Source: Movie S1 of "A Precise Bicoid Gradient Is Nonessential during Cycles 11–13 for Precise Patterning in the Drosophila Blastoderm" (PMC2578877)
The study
The authors hold living Drosophila embryos in a microfluidic device where two laminar streams can keep the front and back halves at different temperatures. They ask how this affects the cytoplasm, the nuclei, the Bicoid protein gradient and later patterning.

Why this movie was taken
It examines the cytoplasm in early wild-type embryos, with imaging aimed at the period before nuclear division cycle 10. Two embryos are shown. Top: uniform 23°C. Bottom: temperature step, anterior (left) at 20°C and posterior (right) at 27°C, exposed from within about 20 min after fertilization. Imaging is differential interference contrast (DIC) at the mid-plane, 20x objective, with no fluorescent marker. The chorion (eggshell) was left on and paraffin oil flowed over the embryos so they could be seen through it. The black dots are not part of the embryo: they are tracers added by software to follow manually tracked particles at the embryo surface. Images were taken every 45 s; no clock or scale bar is visible in the supplied frames, and the exact start time is not given.

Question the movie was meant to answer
How does the cytoplasm behave over time in an embryo whose two halves are at different temperatures, compared with one at a uniform temperature?

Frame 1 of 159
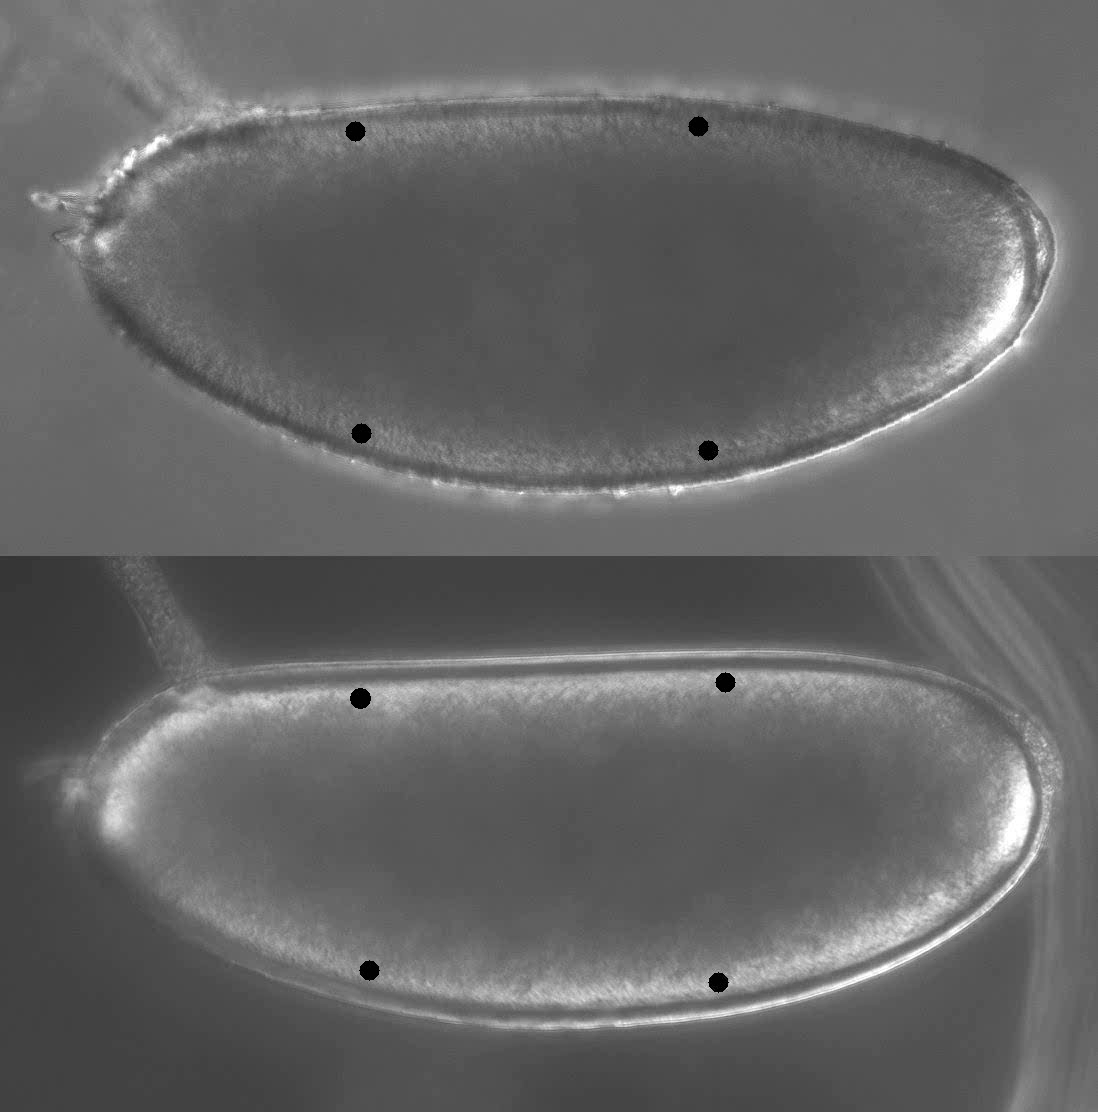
Each embryo is a syncytium: one large cell, roughly half a millimetre long, in which nuclei divide without membranes forming between them. In wild-type Drosophila, the early nuclei divide in near synchrony deep in the yolk, driven by maternal Cdk1-cyclin oscillations. They spread along the axis in about cycles 4-6, then move outward and reach the cortex around cycles 9-10. An actomyosin cortex beneath the plasma membrane contracts and relaxes with these cycles and can drag the cytoplasm along. Because reaction rates rise with temperature, a 20/27°C step could set the two halves running at different paces in one shared cytoplasm, perhaps unbalancing cortical tension or flow; the tracked surface particles will report such movement.

Both embryos appear to be in the preblastoderm stage. Granular, brighter peripheral cytoplasm surrounds a dense, yolk-rich interior that hides any nuclei. The surface is smooth, with no nuclear bulges, cell boundaries or pole cells at the posterior, consistent with a time before cycle 10, although the exact cycle cannot be read. The dorsal appendage at the upper anterior shows dorsal is up. The stepped embryo shows no obvious anterior-posterior difference in organization yet, and one still frame cannot reveal flow.

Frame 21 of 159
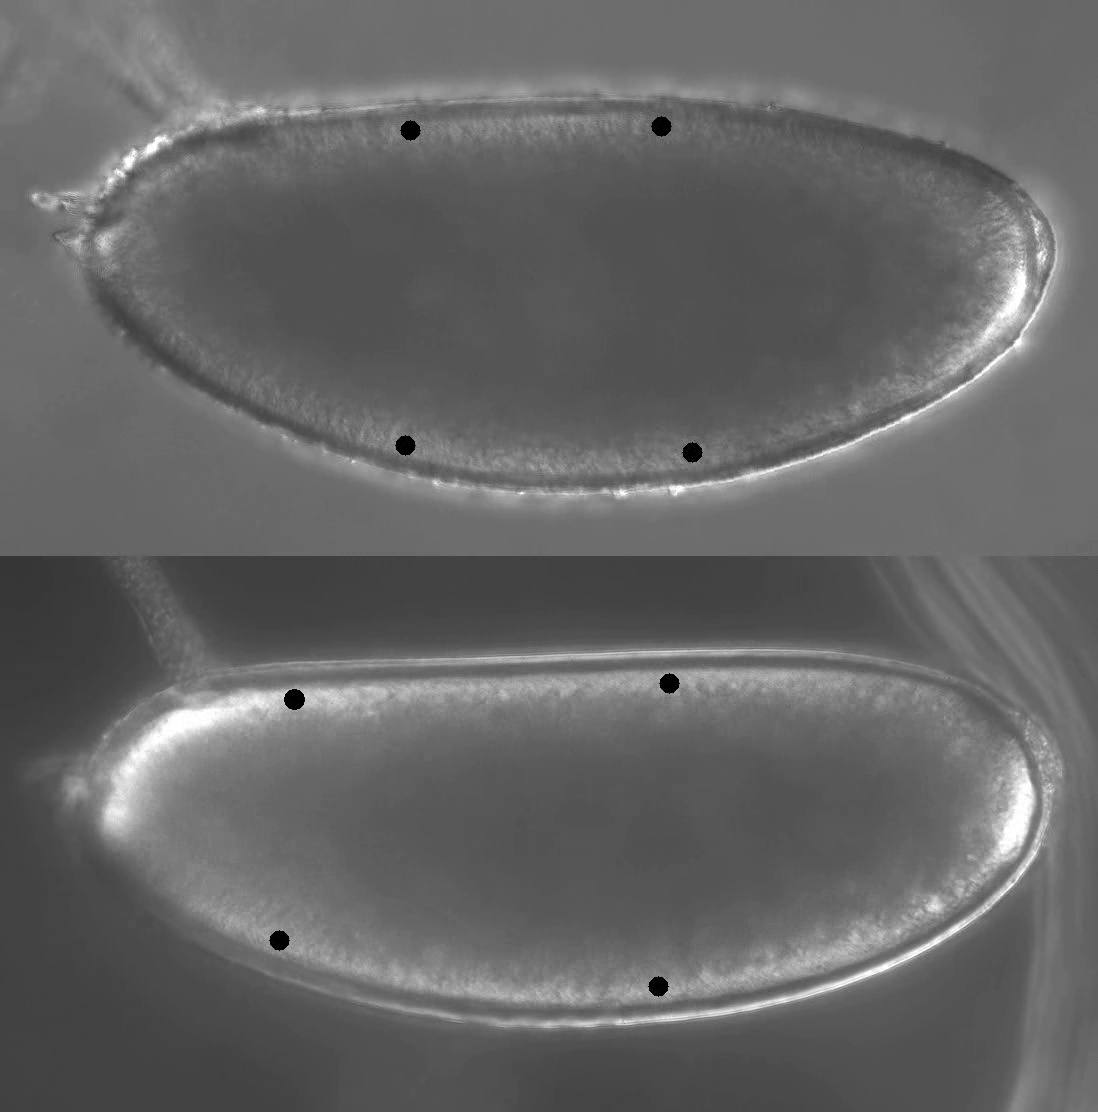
The cortex of the 23°C embryo goes through one nearly symmetric contraction and partial relaxation: tracked particles from both halves converge on mid-embryo for about 10 min, then begin to spread apart, while yolk texture inside slides toward both poles. In other work, cortical contraction toward mid-embryo in cycles 4-6 drives just such a poleward return flow, which spreads the nuclei (PMC10645513). The same mechanism probably acts here, though nuclei and myosin are not visible.

The stepped embryo loses that symmetry, and its warm half leads. The warm posterior surface turns anteriorly within about 2 min; the cool anterior surface moves inward for about 5 min before it turns anteriorly too, so all four particles drift toward the cool pole. The warm pair then reverses at about 11-12 min, while the cool surface keeps moving anteriorly to the end of the interval. Turns that start at the warm end and reach the cool end minutes later fit a warm half running ahead in its cycle, though unequal cortical tension could contribute. Bright, yolk-poor cytoplasm also thickens at the anterodorsal end, probably carried there by this flow.

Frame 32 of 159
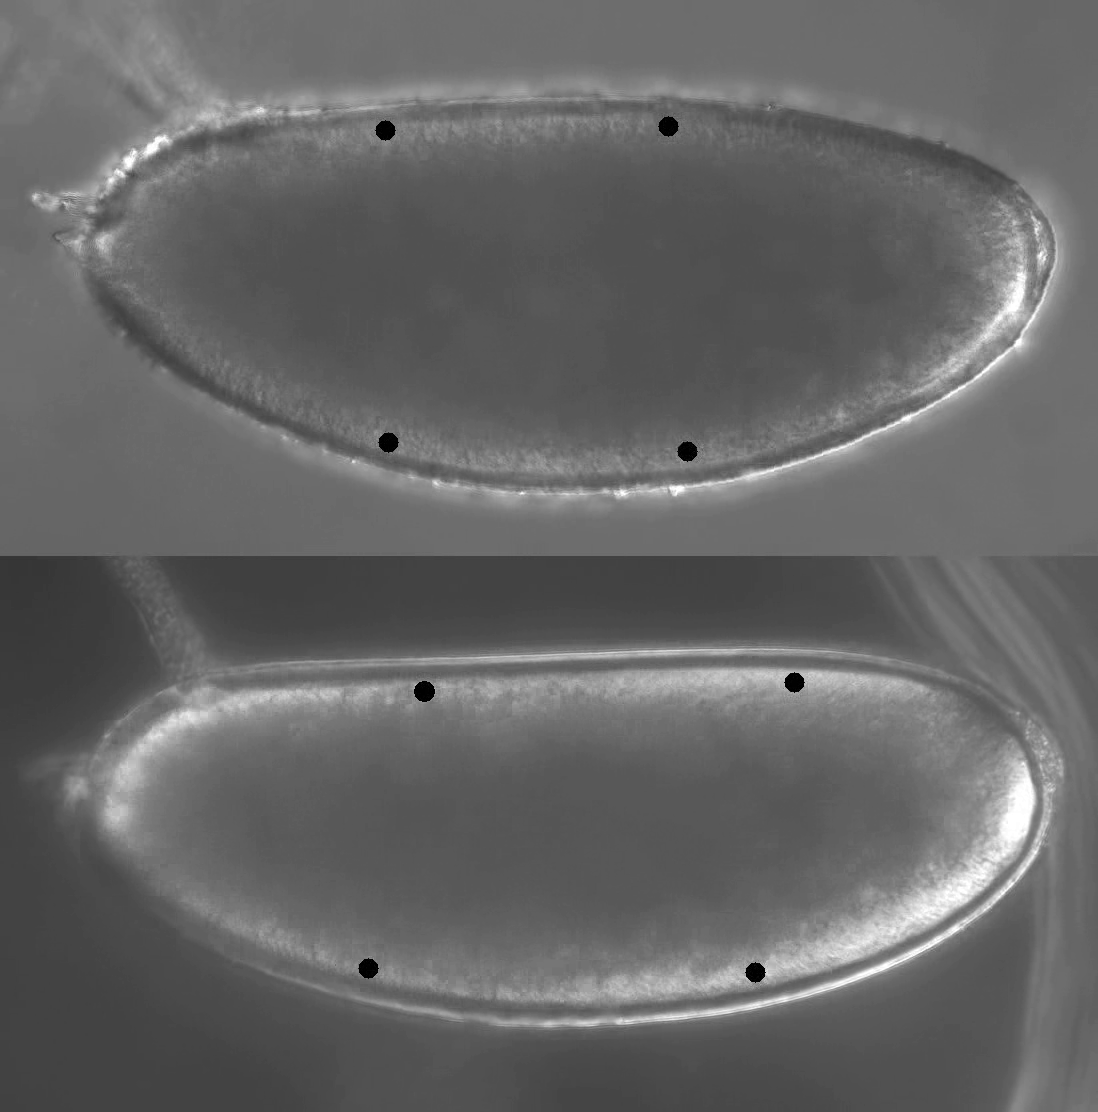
The stepped embryo's surface cytoplasm has reversed and now streams toward the warm posterior. The warm half leads: its particles retreat poleward from the start, while the cool half hesitates, its ventral particle even creeping slightly further anteriorly before turning. The gap between the pairs widens, then closes as the anterior surface speeds up and follows. Net travel is about 10-14% of embryo length in 8 min, all one way. Bright yolk-poor cytoplasm thins anterodorsally and thickens around the posterior flanks, while dark yolk extends toward the anterior pole. Yolk texture at mid-embryo moves anteriorly by roughly as much as the surface moves posteriorly (11-15%), so the interior returns as the surface advances.

The cool half probably contracts inward as warm cortex relaxes, so end-to-end flow replaces mirrored flow; passive dragging is also possible.

The 23°C embryo just finishes relaxing: its particles spread a few percent of embryo length, then stall, with the ventral posterior one turning slightly back, perhaps starting the next contraction.

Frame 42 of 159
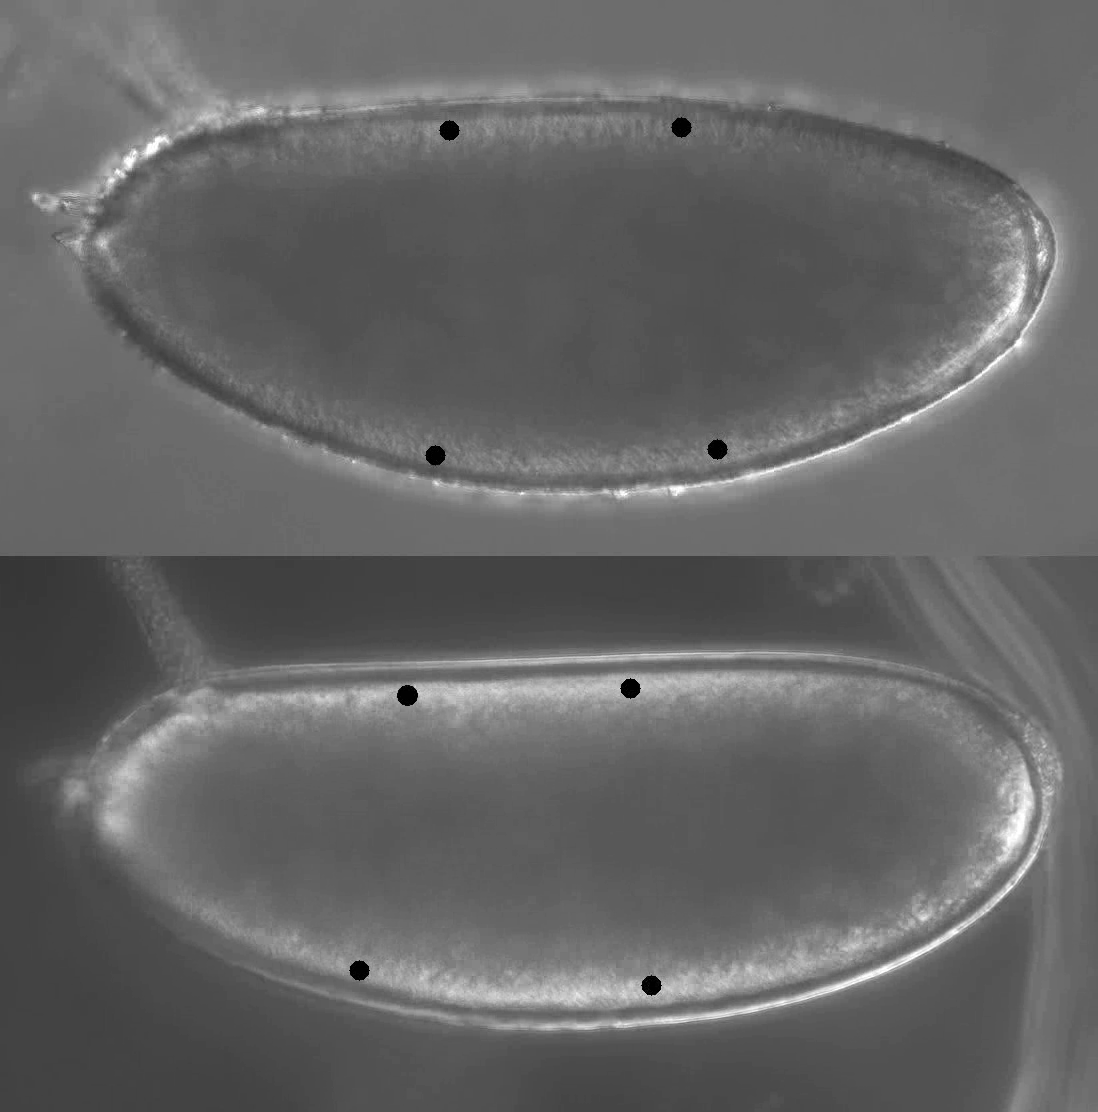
The stepped embryo repeats its out-of-phase surface cycle, so this is an oscillation rather than a one-time response to the step. The cool anterior surface first finishes its inward stroke, moving posteriorly by about 4% of embryo length over 4 min, while the warm surface barely advances. The warm cortex then accelerates anteriorly, by about 17% dorsally and 11% ventrally over the whole interval, and as it does so the cool surface turns back. Probably warm cortex contracts as cool cortex relaxes, although the warm half could also be pushing the cool surface back. Bright cytoplasm drains from the posterior pole and flank and thickens at mid-embryo, while yolk extends posteriorly, consistent with an internal return flow.

The 23°C embryo contracts again, more gently and less symmetrically: its anterior surface moves inward by 5-7%, while its posterior surface drifts 1-3% poleward. The posteroventral turn I noted earlier was therefore not the start of inward movement, and some asymmetry occurs without a temperature step.

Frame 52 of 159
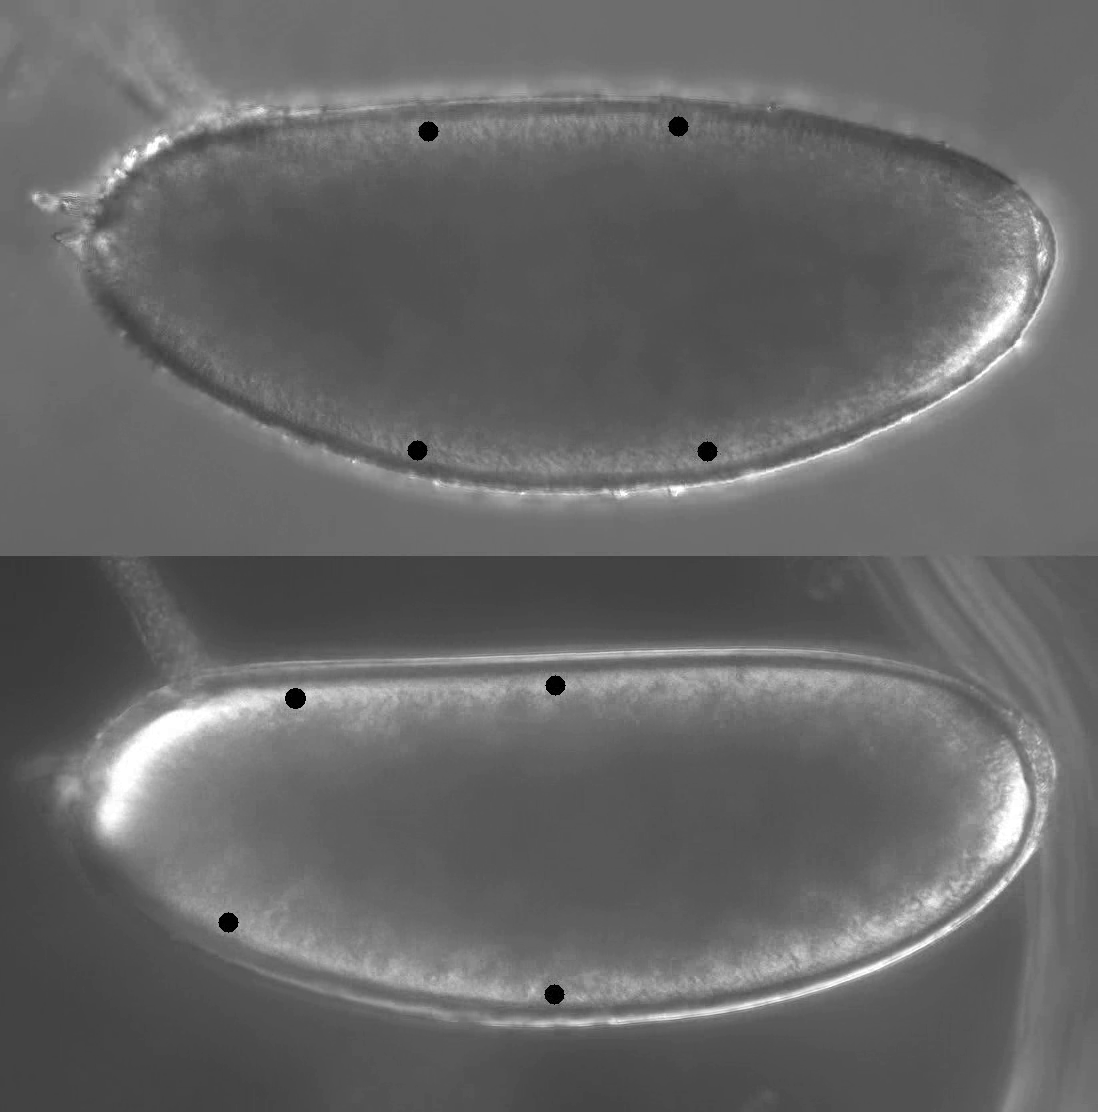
The stepped embryo's surface flow carries on toward the cool pole, then the warm half turns back alone. For about 5 min all four particles run anteriorly, by 11-14% of embryo length. The warm surface then reverses, dorsally before ventrally, while the cool surface keeps creeping poleward more slowly, so the gap between the pairs widens, most clearly dorsally. Viscous cytoplasm should not coast, so this parting weakens my suggestion that the warm half merely pushes the cool one. More likely the cool cortex is still relaxing, or recoiling, as the warm cortex begins to relax. The warm half again turns first, as at the last posterior reversal.

Bright, yolk-poor cytoplasm piles up sharply at the anterodorsal pole while dark yolk withdraws from the anterior end, as expected if surface inflow drives an internal posterior return.

The 23°C embryo relaxes gently: its anterior surface drifts about 2% poleward, mostly late, while its posterior surface barely moves. Large end-to-end transport therefore remains confined to the stepped embryo.

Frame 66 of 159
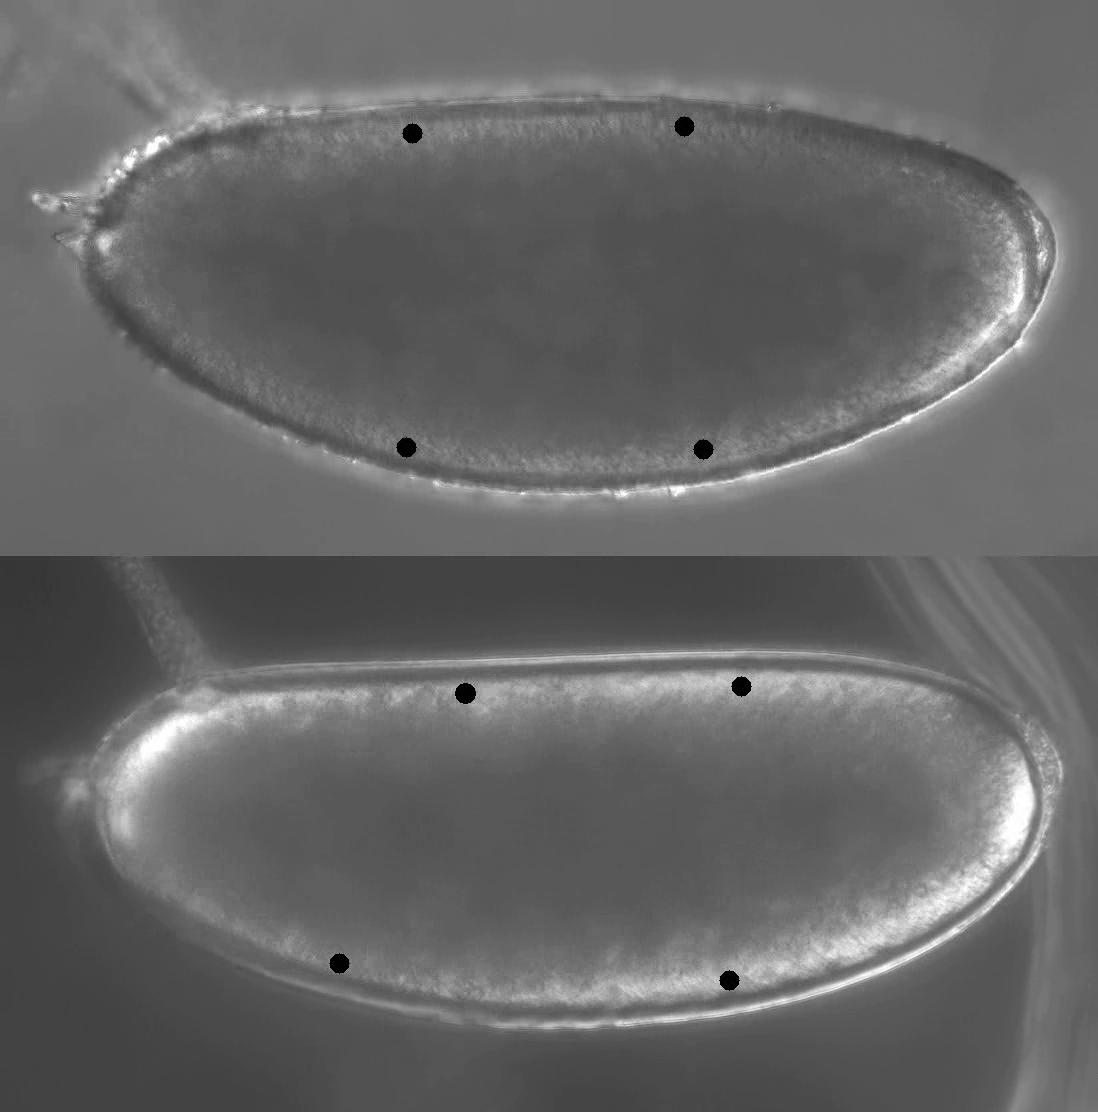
The stepped embryo makes its longest posterior stroke so far, again with the warm half leading. The warm surface runs poleward fastest in the first 5 min, then slows; the cool surface turns posteriorly too, slowly at first, and is accelerating at the end. Net travel in about 10 min is 18-20% of embryo length for the dorsal particles, about 16% for the posteroventral one (leaving out a last step that the surface around it does not share) and 12% for the anteroventral one. Late on, the dorsal cool particle outruns its warm partner and closes the gap that had opened between them. Passive dragging should not let the follower overtake, so this favours active inward contraction of the cool cortex, probably as the warm cortex completes relaxation. The anterodorsal cap of bright cytoplasm thins while the posteroventral flank thickens, and yolk moves anteriorly by about 9-12% on either side of mid-embryo, as return flow.

The 23°C embryo's anterior surface relaxes poleward by 3-4%, then turns inward by about 2%, probably beginning another contraction; its posterior surface barely moves.

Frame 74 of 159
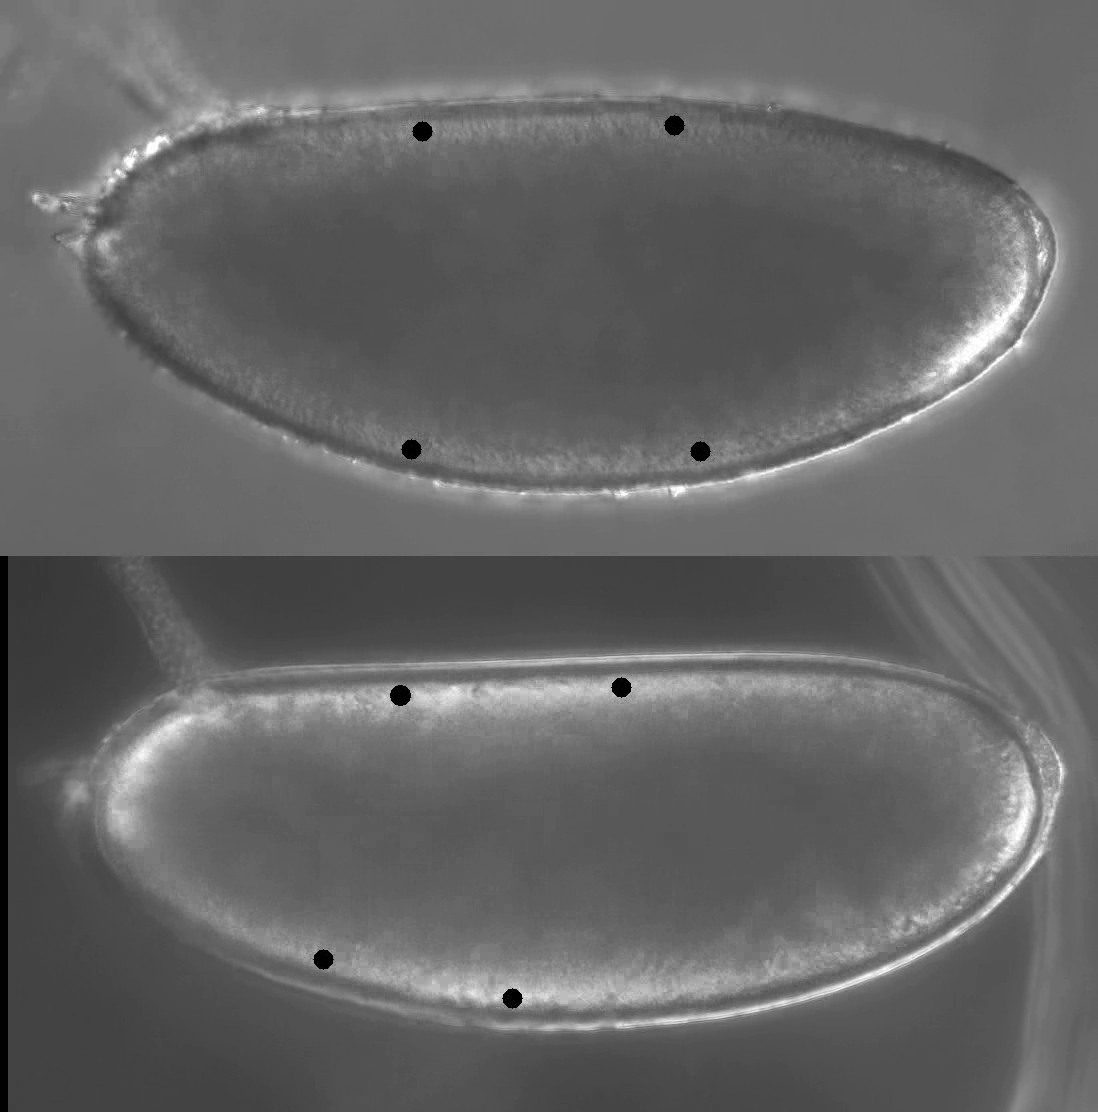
The stepped embryo's warm half starts a new inward stroke before its cool half has finished the last one, so for about 2-3 min both surfaces close on mid-embryo. The warm particles head anteriorly from the outset while the cool ones still advance posteriorly by 2-3% of embryo length. The cool surface moving against the oncoming warm surface supports active contraction in each half, offset in time rather than in strict antiphase. The cool surface then turns back, dorsally before ventrally, probably because its cortex relaxes, though pushing by the warm half could help. Flow becomes end-to-end again: the dorsal warm surface travels 13% anteriorly and the ventral about 17%. The ventral tracer itself shows 23%, but in its last 45 s it jumps by more than 9% while the surface on either side of it moves under 4%, so the excess is a tracking slip. Bright cytoplasm thins posteroventrally and gathers at mid-embryo as yolk in the posterior half moves posteriorly by 6-10%, the opposite way to the surface.

The 23°C embryo contracts almost symmetrically, each surface moving inward by only 1-2%; its ventral side then relaxes, confirming the contraction suspected earlier.

